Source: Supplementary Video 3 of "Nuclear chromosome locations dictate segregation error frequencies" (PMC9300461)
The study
The authors make dividing human cells and intestinal organoids go through mitosis with drugs that disturb it, then use single-cell DNA sequencing, FISH and live imaging to ask how individual chromosomes are distributed to the daughter cells.

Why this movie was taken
It shows cell divisions in a human small-intestinal organoid treated with ZM447439, an inhibitor of the mitotic kinase Aurora B, used as a second drug besides the MPS1 inhibitor Cpd-5. Cells express H2B-mNeon, a fluorescent histone that marks chromatin, so nuclei and mitotic chromosomes are visible. Two panels show the same organoid: left, colour-coded by depth (magenta 0 µm to red 37.5 µm); right, a maximum projection in a dark-red to yellow colour scale, which appears to show brightness. The printed clock runs from 00h 00m to 17h 57m over 360 frames, so about 3 min per frame. There is no lateral scale bar, and the drug dose for this movie and the intestinal region are not stated. No untreated organoid is shown.

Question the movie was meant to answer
How do chromosomes behave when organoid cells divide with Aurora B inhibited, and what do the resulting nuclei look like?

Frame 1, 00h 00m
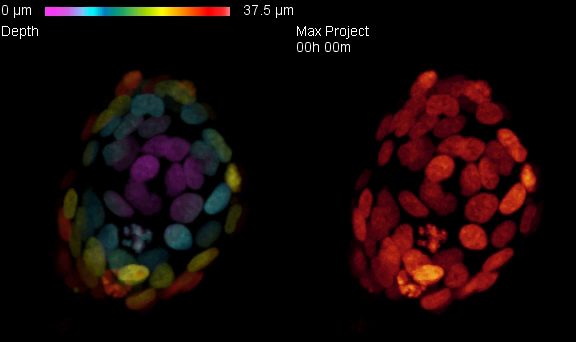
This organoid is a hollow ball of human small-intestinal epithelium, probably one cell thick around a lumen: nuclei nearest the objective lie centrally and deeper ones ring the edge, as expected of a curved sheet. Its dividing stem and progenitor cells renew the layer. H2B-mNeon marks only chromatin, so spindles, membranes and the lumen are inferred.

In a normal division, chromosomes condense, attach to spindle microtubules and align at a metaphase plate before sister chromatids separate. Aurora B, at inner centromeres, destabilises wrong kinetochore-microtubule attachments so they can be remade. It also supports the spindle checkpoint and, later, cytokinesis. ZM447439 blocks it, so the experiment asks where misattached chromosomes go and what nuclei result.

Most cells are now in interphase, with smooth, oval nuclei of decondensed chromatin. One cell on the near face is in mitosis: its chromatin has condensed into separate clumps scattered over a nucleus-sized area with no plate, consistent with prometaphase. A single frame cannot tell ordinary early congression from a drug-induced alignment failure. A deeper cell at the lower edge also has bright, lumpy chromatin, probably mitotic, though a dying cell is possible. How long the drug has acted is not stated, so this is not an untreated baseline.

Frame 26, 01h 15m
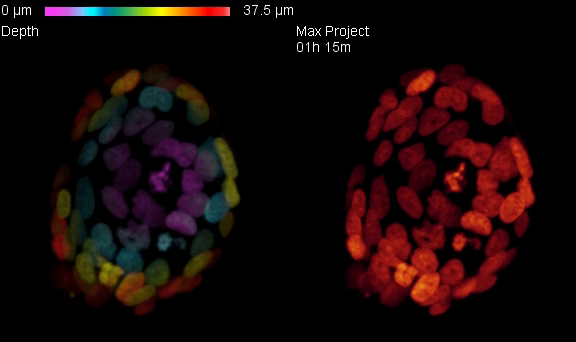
Two mitoses end without clean segregation while two more begin. The near-face prometaphase cell never forms a plate: its chromosomes stay scattered past 36 min, then from about 48 min divide into a deeper ring and a smaller, nearer clump that remain joined, before dimming into one irregular, ring-like nucleus. Blocking Aurora B could explain this incomplete separation, since attachment errors go uncorrected and the weakened checkpoint allows exit anyway. A further set hidden along the viewing axis remains possible.

The deeper clumped chromatin also coalesces into smoother lobes, favouring mitotic exit over the death I considered earlier, though not proving it.

Two neighbouring cells condense their chromatin between about 24 and 51 min. The central one briefly shows two short parallel bars at 01h 12m but is again an uneven, branched mass by 01h 15m. The lower one gathers its chromosomes into a compact cluster by 01h 06m, and a thinner loop is then drawn out of it. Because the loop leaves an already gathered cluster, this is probably an unequal, still-bridged separation. Both remain condensed, so their outcome is open.

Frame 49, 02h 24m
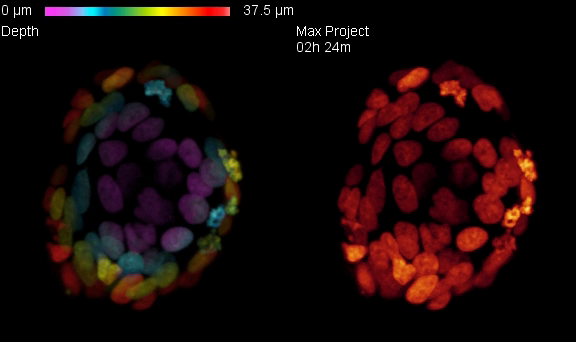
The central cell now leaves mitosis with its chromosomes apparently still together. Its branched mass closes into a compact ring by about 01h 36m, then fades within about 9 min into one dim, hollow-centred nucleus. It lies at the near limit of the imaged volume, so a sister set above it cannot be excluded. The bridged lower cell decondenses with its parts still joined, a larger lobe and a smaller, dimmer one. The earlier near-face product is still lobed over an hour later, as expected if chromatin is re-enveloped without being gathered into a compact set.

Other cells keep entering mitosis, so the inhibitor does not block entry. A right-flank nucleus turns granular at 01h 27m, breaks into clumps by 01h 36m and stays scattered without a clear plate past 02h 12m. Between 02h 18m and 02h 24m this single mass parts into a ring and a compact, deeper clump. Spindle forces can therefore still pull chromosomes apart, but unevenly and without prior alignment. A lower-right rim cell and a deep left-flank cell condense by about 01h 45m, and two more, at the upper pole and right rim, by 02h 24m.

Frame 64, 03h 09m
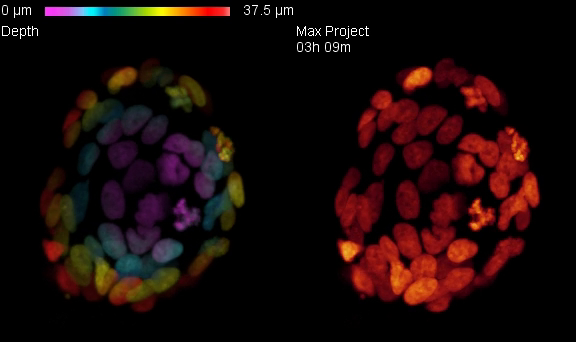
The epithelium keeps cycling cells through faulty mitosis. On the right flank, the two parts of the divided chromosome mass dim together from 02h 30m and look decondensed by about 02h 39m while still touching, so the cell may not have been cut in two, though no membrane is labelled. The lower-right rim cell's chromosomes separate into two lumps at different depths by 03h 03m, and by 03h 09m these have closed into one lobed nucleus, as expected if separation starts but cytokinesis fails.

Beside the right-flank cell, another nucleus turns granular by 02h 54m and resolves into condensed clumps by 03h 00m. At 03h 09m its chromosomes form a branched cluster without a plate, so it is probably in prometaphase.

The right-rim cell stays condensed throughout, at 02h 30m with a clump apart from its main mass. The upper-pole cell scatters its chromosomes, then gathers them into a dimmer, smoother-lobed mass, perhaps beginning exit. Thus the weakened checkpoint can still leave cells condensed for at least 45 min.

The earlier central product persists as a deeply indented, nearly ring-shaped nucleus, probably because the envelope re-formed around chromosomes arranged in a ring.

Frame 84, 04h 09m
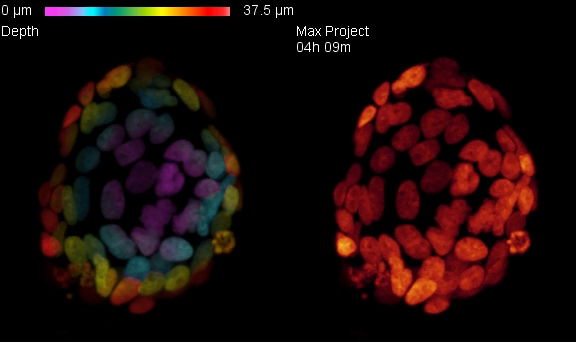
The inhibited cells leave mitosis either undivided or badly divided. The right-flank cell never aligns its chromosomes: its branched cluster draws into a tighter, open-centred group by 03h 39m, blurs by 03h 48m and is a dim, lobed nucleus by 04h 00m. It was condensed for roughly 45 to 50 min, so its weakened checkpoint probably delayed exit only until attachment errors were tolerated. The upper-pole cell also decondenses into an irregular nucleus, confirming the exit suspected earlier.

The right-rim cell does split, unequally. Its chromosomes are one continuous mass at 03h 15m; by 03h 21m they have parted into a compact, bright body and a thinner piece, with small fragments between them, and both then dim. Such an uneven split with trailing chromatin fits misattached chromosomes being pulled apart uncorrected.

Entry continues: a lower-right rim nucleus condenses by 03h 48m and forms a ring by 04h 09m, probably chromosomes arranged around a forming spindle. At the lower left, two separate deep nuclei become clumped almost together by about 03h 51m to 04h 00m; they could be mitotic or apoptotic.

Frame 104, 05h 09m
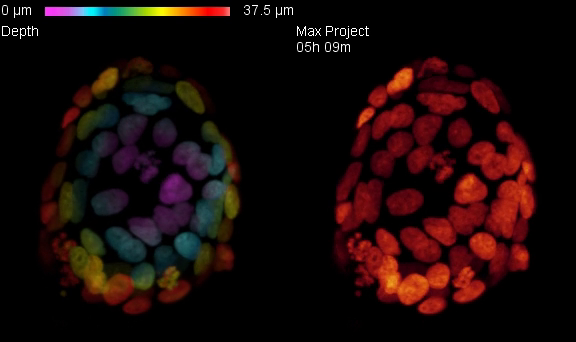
The inhibited cells keep condensing their chromosomes but fail to align or cleanly separate them. The lower-right rim cell holds its ring until about 04h 30m, narrows it to a curved bar at 04h 33m, then stretches into a bright part and a dimmer, deeper part from 04h 39m to 04h 48m. The parts never come apart; they round up into one small, decondensed nucleus by 05h 09m. This looks like a separation that began after roughly an hour and failed.

Two new cells enter. A nucleus at the lower edge turns granular at 04h 30m, then gathers its clumps into a lobed cluster without a plate. On the near face, a large, dim nucleus, probably in G2, stays intact through 04h 48m; its chromosomes are scattered by 05h 00m and drawn into a loose, open cluster by 05h 09m. This rapid gathering suggests spindle forces still act on the chromosomes without aligning them. A cell near the upper pole is also condensed by 05h 09m.

The deep lower-left clumps persist for an hour as two groups, matching the two nuclei they came from: neighbouring mitoses, a binucleate cell or dying cells. The bright central nucleus fills out, its indentation less obvious, through remodelling or rotation.

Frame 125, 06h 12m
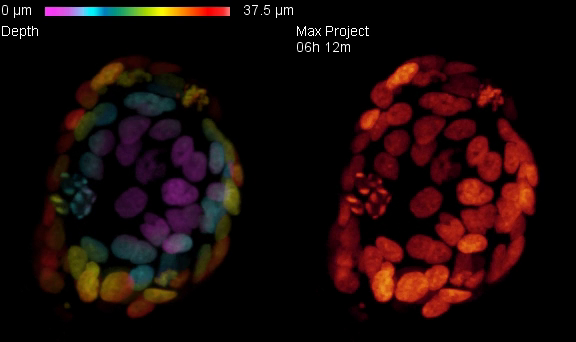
Two cells now divide their chromosomes unequally, while others slip out undivided. The lower-edge cell, condensed for about 90 minutes without a plate, parts its chromosomes into two clumps at 06h 00m that move farther apart, at different depths, by 06h 03m. They draw together again by 06h 12m as they blur, suggesting that cytokinesis is failing. A cell near the upper pole passes through a ring and a bar, then splits by about 06h 03m into a rounded mass and a thin arc.

The near-face cell exits without visible anaphase: its chromosomes shift between arcs and an open ring, then dim from about 05h 51m into one notched nucleus. The deep lower-left groups smooth into crescents by about 05h 21m and lobed nuclei by 05h 42m, so they were mitotic. An upper-right cell condenses by 05h 24m and still has no plate.

On the left flank, two adjoining nuclei coarsen from 05h 51m, concentrate chromatin at their rims by 06h 00m and break into smooth, capped bodies by 06h 12m, never resolving into chromosomes. This is probably apoptosis. Meanwhile the ball has widened by about 12 to 15% since the start, probably through lumen filling.

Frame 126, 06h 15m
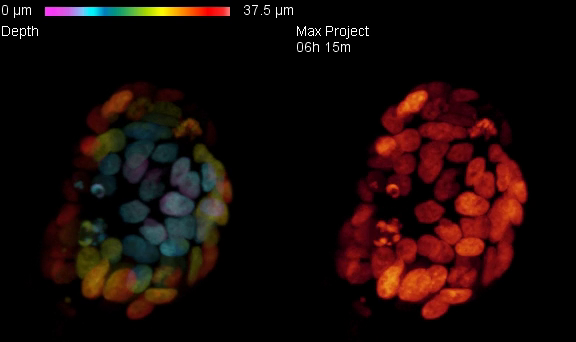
The epithelial ball has abruptly shrunk, probably because its lumen lost fluid and the stretched wall recoiled. Within one 3-min frame nuclei draw together by about 14% across the ball and 8% along it. The upper pole moves toward a nearly stationary lower edge, near-face nuclei sink several micrometres and crowd, and one central nucleus becomes smaller and angular. Nuclei approaching one another argues against simple stage drift. In pancreatic organoids, raising epithelial permeability lowers lumen pressure [PMC12807866], so a sudden leak is plausible; nothing here ties it to Aurora B inhibition.

The dying left-flank cells are a candidate for the breach, since their nuclei were already fragmenting about 15 min earlier. Most of their globules are displaced much farther than neighbouring nuclei, as if no longer held by the layer, while a hollow body and a fainter fragment lie apart, probably pieces of the same dying nuclei. The timing makes a leak there possible, but no fluid or junction is labelled.

Mitosis evidently survives the recoil: the upper-right cell's chromosomes remain condensed, now in a tighter, arched cluster, though turning of the cell could create that shape.

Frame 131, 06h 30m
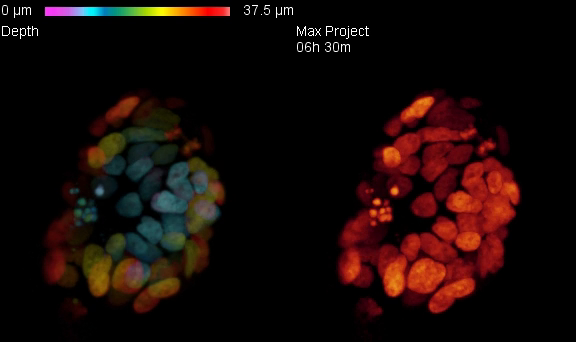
The upper-right cell now visibly splits its chromosomes after about an hour condensed without a plate. Its cluster opens into a ring at 06h 24m, and by 06h 27m two lumpy masses of similar size lie apart, separating slightly further by 06h 30m. Unlike the uneven splits seen before, this one looks nearly balanced, so the inhibited cells vary widely in how chromosomes are shared. The ragged masses suggest that poorly aligned, perhaps misattached, chromosomes were pulled apart, but neither the chromosome shares nor sister-chromatid separation can be read here.

The left-flank nuclei complete their collapse: their chromatin rounds into smooth, dense globules that pack together, as in apoptotic nuclear fragmentation. Above them, the hollow body closes into one compact sphere by 06h 21m, as chromatin marginated at the rim of a dying nucleus does when it collapses. Mitotic errors could trigger this death, but neither cell's history shows it.

The epithelium keeps contracting more slowly, by about 1 to 2% per frame, its near-face nuclei sinking further. This tailing off fits continued leakage or relaxation of the wall after the first recoil.

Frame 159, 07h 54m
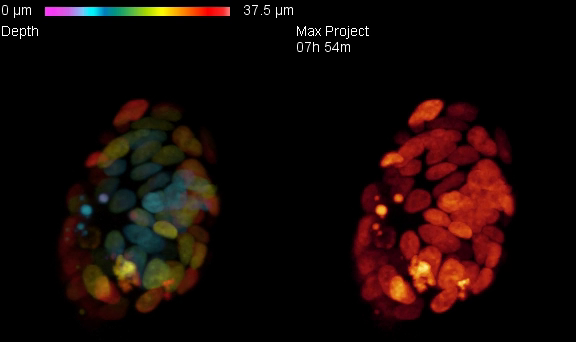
Aurora B-inhibited cells continue into mitosis while the earlier division ends. The upper-right cell's separated masses reach their greatest distance at about 06h 33m, then draw together and fade in contact by 06h 48m. Daughter nuclei often close up after a normal division, so this may be that, or a failed cytokinesis; its products cannot be followed.

At the lower edge, a large nucleus becomes more granular by 06h 57m and resolves into individual chromosomes by 07h 12m. Its size could reflect G2 or extra DNA from a failed division. The chromosomes form a ring by 07h 27m, then an uneven mass with trailing clumps, as if the spindle gathers most but leaves some uncongressed. Nearby, a deeper cell shows a compact bar at 07h 27m, possibly a plate or an edge-on ring. By 07h 39m only dimmer, separate clumps remain, so stable alignment is not established.

The left-flank apoptotic globules reduce to one dense sphere plus fragments by 06h 45m, probably through coalescence, then persist without visible clearance. A small, deeper body passes behind the central nucleus, so it is probably debris drifting in the lumen, not that cell's micronucleus.

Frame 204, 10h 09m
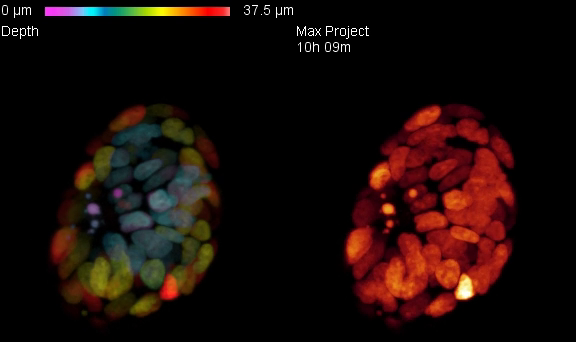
Several more inhibited cells complete mitosis without an ordered anaphase. The large lower-edge cell has decondensed by 08h 18m into the neighbourhood of a U-shaped chromatin outline, possibly its misshapen product or overlapping nuclei. The oval nucleus below it condenses by 08h 18m, never shows a plate and is a lumpy nucleus by 09h 00m.

The deeper lower-right cell draws its clumps into a compact mass by 08h 39m, about 80 min after condensing, then smooths and enlarges as one very bright body. Growth favours re-forming a single nucleus over pyknosis, but its lasting density leaves early death possible.

A near-face cell beside the apoptotic globules scatters its chromosomes by 08h 21m. They lie in two uneven columns from about 08h 45m to 08h 57m, disperse again into separate groups, and become at least two small, rounded lobes or nuclei by about 09h 33m to 09h 48m. The envelope probably re-formed around poorly divided groups. An upper cell forms a narrow bar from about 09h 09m to 09h 27m with chromatin left beside it, possibly a plate or edge-on ring, then spreads and fades.

The uncleared globules now lie nearer the objective than neighbouring nuclei, suggesting retention toward the basal side.

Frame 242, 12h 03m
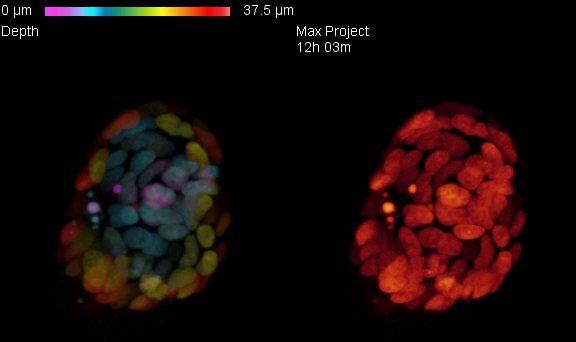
Two neighbouring cells at the lower edge go through mitosis almost together and both pull their chromosomes apart, unevenly, about 12 hours into the recording. By 10h 48m one has scattered chromosomes while the other is still granular, probably in late prophase. By 11h 06m both are in a prometaphase-like state. The first cell's chromosomes open into a rosette by 11h 24m, as if spindle and chromosome-arm forces arrange them radially without biorienting them all; by 11h 39m they form two groups at different depths. The second cell's ragged mass parts by 11h 33m into a larger and a smaller mass, the smaller carrying roughly a third of the bright signal. Both cells blur by 11h 45m. By 12h 03m the first is a dim, lobed nucleus with its groups touching, while the second leaves a large and a small body side by side. Missegregation with little or no lasting separation is the likely result.

The very bright deep body gains a side lobe by 10h 27m, then shrinks and fades after 10h 48m. The lower wall sinks while central nuclei rise, so the organoid is probably tilting, and the body may have left the imaged depth. The apoptotic globules still persist uncleared.

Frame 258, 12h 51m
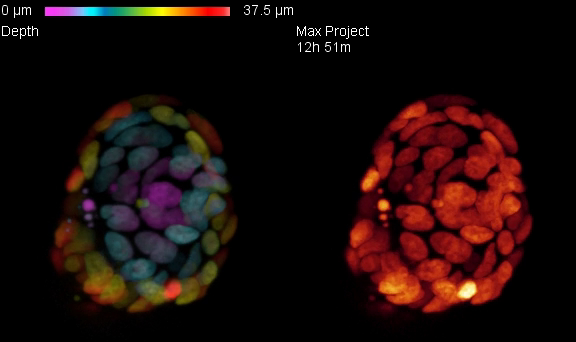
The organoid is reinflating, probably as its lumen regains fluid: the wall widens by about 8% and lengthens by about 5%, gaps open between near-face nuclei, and these nuclei rise several micrometres toward the objective. Most of this is gradual, but nuclei move apart by about 3% in both directions within the last 3 min, faster than steady secretion would predict. The wall may be yielding, or a fold or attachment letting go. Continued tilting may add to the rise.

No cell shows a clear new prometaphase, so this is mainly a period of post-mitotic remodelling. One lumpy product of the recent lower-edge divisions rounds into a smoother nucleus by 12h 51m, probably as chromatin decondenses and the envelope expands, while the large central nucleus, or overlapping pair, remains deeply indented.

A deep, very bright, smooth body appears at the lower edge by 12h 27m and intensifies. It may be the earlier dense body returning to the imaged depth, but a newly condensing or pyknotic nucleus is possible.

The small body behind the central nucleus rises by roughly 10 µm, supporting debris in the lumen. The isolated apoptotic sphere fades, through degradation or leaving the imaged volume, while the adjacent globules persist.

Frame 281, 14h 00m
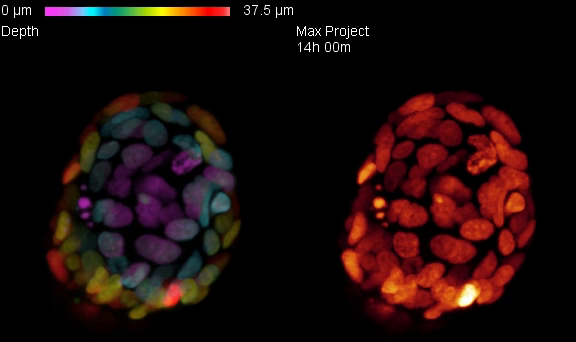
Two adjoining chromatin masses on the upper-right near face enter mitosis nearly together, so the pause in new entries was temporary. The lower one turns granular by 13h48m, while its dimmer, deeper partner is still fairly smooth. By 14h00m both have resolved into coarse, separate clumps without a plate, probably early prometaphase. Such close timing fits two nuclei or lobes sharing one cytoplasm and its CDK1 activation, as a cell that had failed cytokinesis would, but neighbouring cells could coincide and no membrane is labelled. A near-face nucleus toward the lower left is also granular at 14h00m, perhaps in prophase.

The very bright deep body stays smooth and dense for over an hour without resolving into chromosomes, weakening the idea of new mitotic entry and favouring pyknosis or an unusually compact nucleus.

Slight further widening and more nuclei nearer the objective suggest slow reinflation. On the right flank, a thin curved nucleus now wraps a rounded one: perhaps squeezing by a rounded neighbour, or engulfment, but chromatin alone cannot tell.

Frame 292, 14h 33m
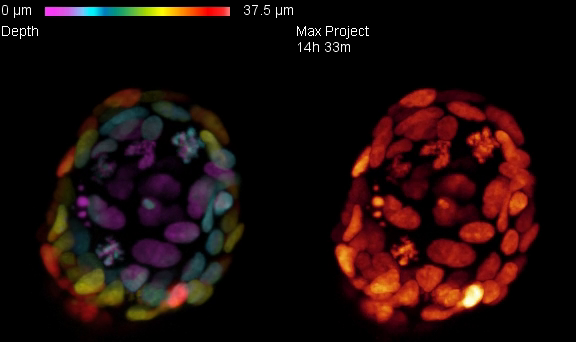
A wave of mitotic entry now runs across the near face: four chromosome clusters are condensed at once by 14h 33m, none with a metaphase plate. The upper-right pair of masses merges into one cluster by 14h 06m, then opens into a rosette with three or four projecting arms by 14h 18m to 14h 30m. This strengthens the case for a single cell with two nuclei or a lobed one, since a shared spindle could gather both sets once the envelopes broke down, and the arms could reflect extra spindle poles. Such a cell probably carries extra DNA from an earlier failed division, though that was not traced.

The lower-left nucleus was indeed in prophase; individual chromosomes emerge by 14h 12m and gather into a ragged cluster. Two upper nuclei turn granular by about 14h 18m to 14h 27m and are clumped by 14h 33m. Their close timing may be chance.

The organoid widens by roughly another 5%, nearly half of it in the last 3 min, so reinflation again includes a small step. Central nuclei dim, probably because the near wall is rising out of the imaged volume rather than losing chromatin.

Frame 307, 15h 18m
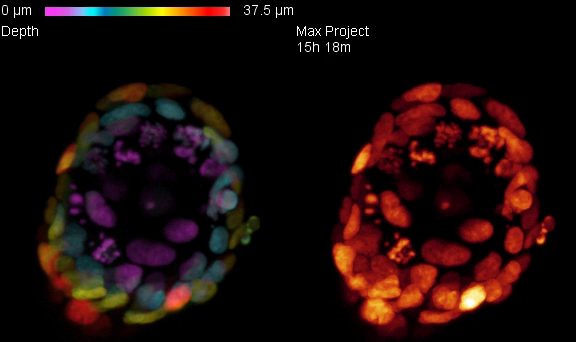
Cells of the near face are held in mitosis while a neighbour dies. All four earlier clusters stay condensed for at least another 45 min, and a fifth nucleus turns granular by 14h 54m and is clumped by 15h 03m. One upper cell gathers most of its chromosomes into a bar at 15h 03m and again at 15h 18m, with a few left outside: the nearest thing yet to a plate. The lower-left cell's chromosomes form two parallel bars at 15h 03m but are one cluster again by 15h 12m, so this was probably an open ring seen from the side. The upper-right rosette parts into about three uneven groups by 15h 12m. A multipolar separation would do this, and a cell with two nuclei could carry the extra poles.

The large right-flank nucleus beside the wrapped one becomes patchy by 14h 48m, gains dense edges and never resolves into chromosomes, so it is probably dying. At 15h 03m it is stretched, and by 15h 06m it is torn in two. Its lower part trails past the neighbouring nuclei as a streak and by 15h 12m chromatin lies outside the wall, so at least part of this cell was probably expelled basally. Its upper part shifts toward the rosette. Failed division could trigger such death; its history is untraced.

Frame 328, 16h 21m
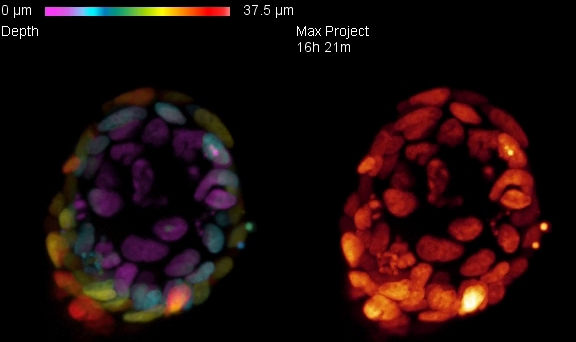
The wave of mitoses ends in botched separations that mostly collapse back into single nuclei. One upper cell's bar opens at 15h 27m and parts into a larger arc and a smaller mass by 15h 33m, but these rejoin by about 15h 42m as one lobed nucleus. The topmost cell parts into a brighter and a dimmer mass by 15h 48m, and these close into one indented nucleus by 16h 03m. The rosette's groups also re-fuse, giving one broad, scalloped nucleus from about 15h 39m. Loss of Aurora B's support for cytokinesis could explain such regression and would compound polyploidy.

The lower-left cell holds out longest, about 100 min, then separates its chromosomes unequally between 15h 48m and 15h 54m, leaving a cluster of rounded lobes. A deeper neighbour condenses by 15h 48m and forms an open ring by 16h 03m.

Beside the former rosette, the upper part of the torn right-flank nucleus probably forms the body that becomes dense by 15h 27m and breaks into globules. Some lie over an adjacent nucleus; engulfment is possible but unproven.

Near the centre, a faint nucleus becomes patchy and crumpled from 16h 18m as the organoid narrows by a few percent, suggesting both that the near wall has sunk back and that this cell is dying.

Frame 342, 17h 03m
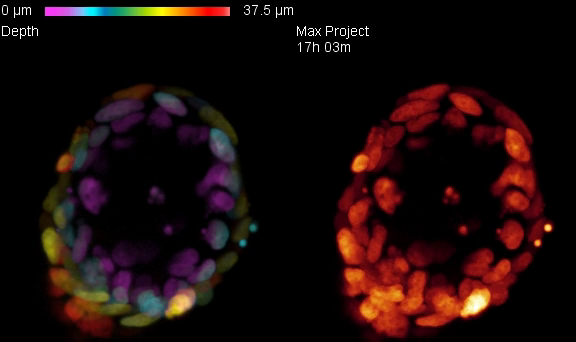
A central near-wall cell dies and the lumen then fills again. The crumpled nucleus stretches and breaks up between 16h 21m and 16h 27m: one piece rounds up with a dense rim about 10 µm deep and becomes a cluster of small globules, another condenses to a bright dot, and a third lodges against the left near-face nucleus as a bright side lobe. The rimmed pieces and globules fit apoptosis, with some of the cell shed into the lumen. A second lumenal body nearby is the older debris, which drifts beside the fading oval nucleus.

The organoid then widens by about 4%, and near-face nuclei fade in sequence as the near wall rises beyond the imaged volume.

The deeper lower-left cell slips out of mitosis. Its open ring of chromosomes tightens by 16h 42m, blurs by 16h 57m and is a dim, lumpy nucleus by 17h 03m, with no visible anaphase after roughly an hour condensed. A deep upper-left flank nucleus breaks into faint clumps by 16h 33m, probably another mitosis, and they are smoother by 17h 03m. The globules over the upper-right nucleus dim sharply after 16h 42m, through digestion or rising out of view, so engulfment remains unproven.

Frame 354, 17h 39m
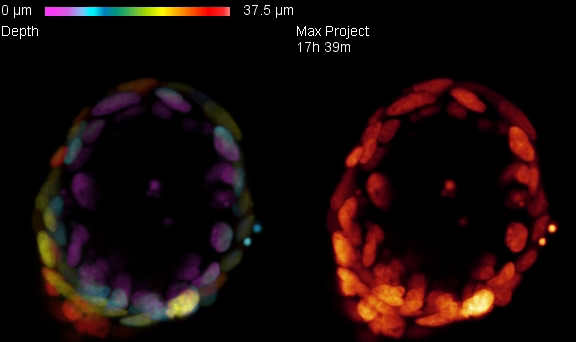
The organoid keeps inflating, probably by fluid secretion into the lumen. It widens by another 5% or so over 36 min, far more slowly than the earlier collapse, which fits gradual filling and sudden leakage. The bright nucleus on the upper-left flank becomes longer and narrower, perhaps flattened as its wall stretches, though rotation could do the same.

The dim lower-central nuclei vanish by about 17h 21m, and those near the upper pole fade, consistent with the near wall leaving the imaged volume. The side lobe on the left near-face nucleus, a fragment of the dead central cell, fades too, by drifting out of view or being digested, so its loss says nothing about that nucleus's own shape.

In the lumen, one globule persists while its companions and the separate body dim, through coalescence, degradation or drift out of view. The rounded right-flank nucleus beneath the curved one fades, leaving a brighter core and a small dot: possibly fragmentation, possibly underlying debris.

No new mitotic entry is clear. The deep upper-left clumps have smoothed by about 17h 33m, and the deeper lower-left slippage product remains lumpy.

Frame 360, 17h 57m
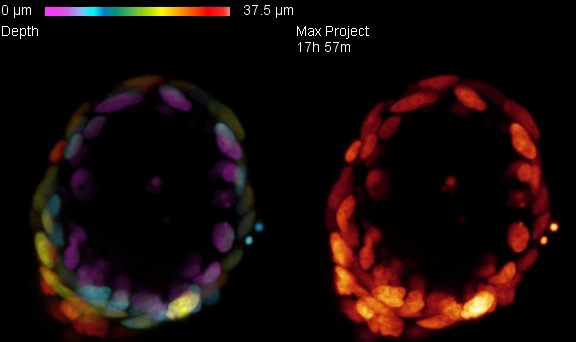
The organoid ends the recording still slowly inflating, with no visible mitosis. The wall widens by only about 2% over 18 min, and several right-flank and lower nuclei lie nearer the objective while the left near-face nucleus dims steadily. Continued lumen filling carries the near wall out of the imaged volume; slight tilting probably adds to this, since nuclei at the lower edge rise while the bright upper-left flank nucleus does not. Because near-wall cells are lost from view, the absence of mitoses does not show that cycling has stopped.

The abnormal nuclear shapes persist: the deeper lower-left slippage product remains a lumpy cluster nearly an hour after it decondensed, and a left-flank nucleus stays waisted, though that could be two overlapping nuclei. The very bright body at the lower edge is as large as its neighbours and does not fragment, which weakens the pyknosis I favoured earlier; a compact nucleus, extra DNA or overlapping nuclei are all possible.

Lumenal debris keeps fading, while the two dense spheres outside the right wall persist, probably as uncleared fragments of the cell expelled there.

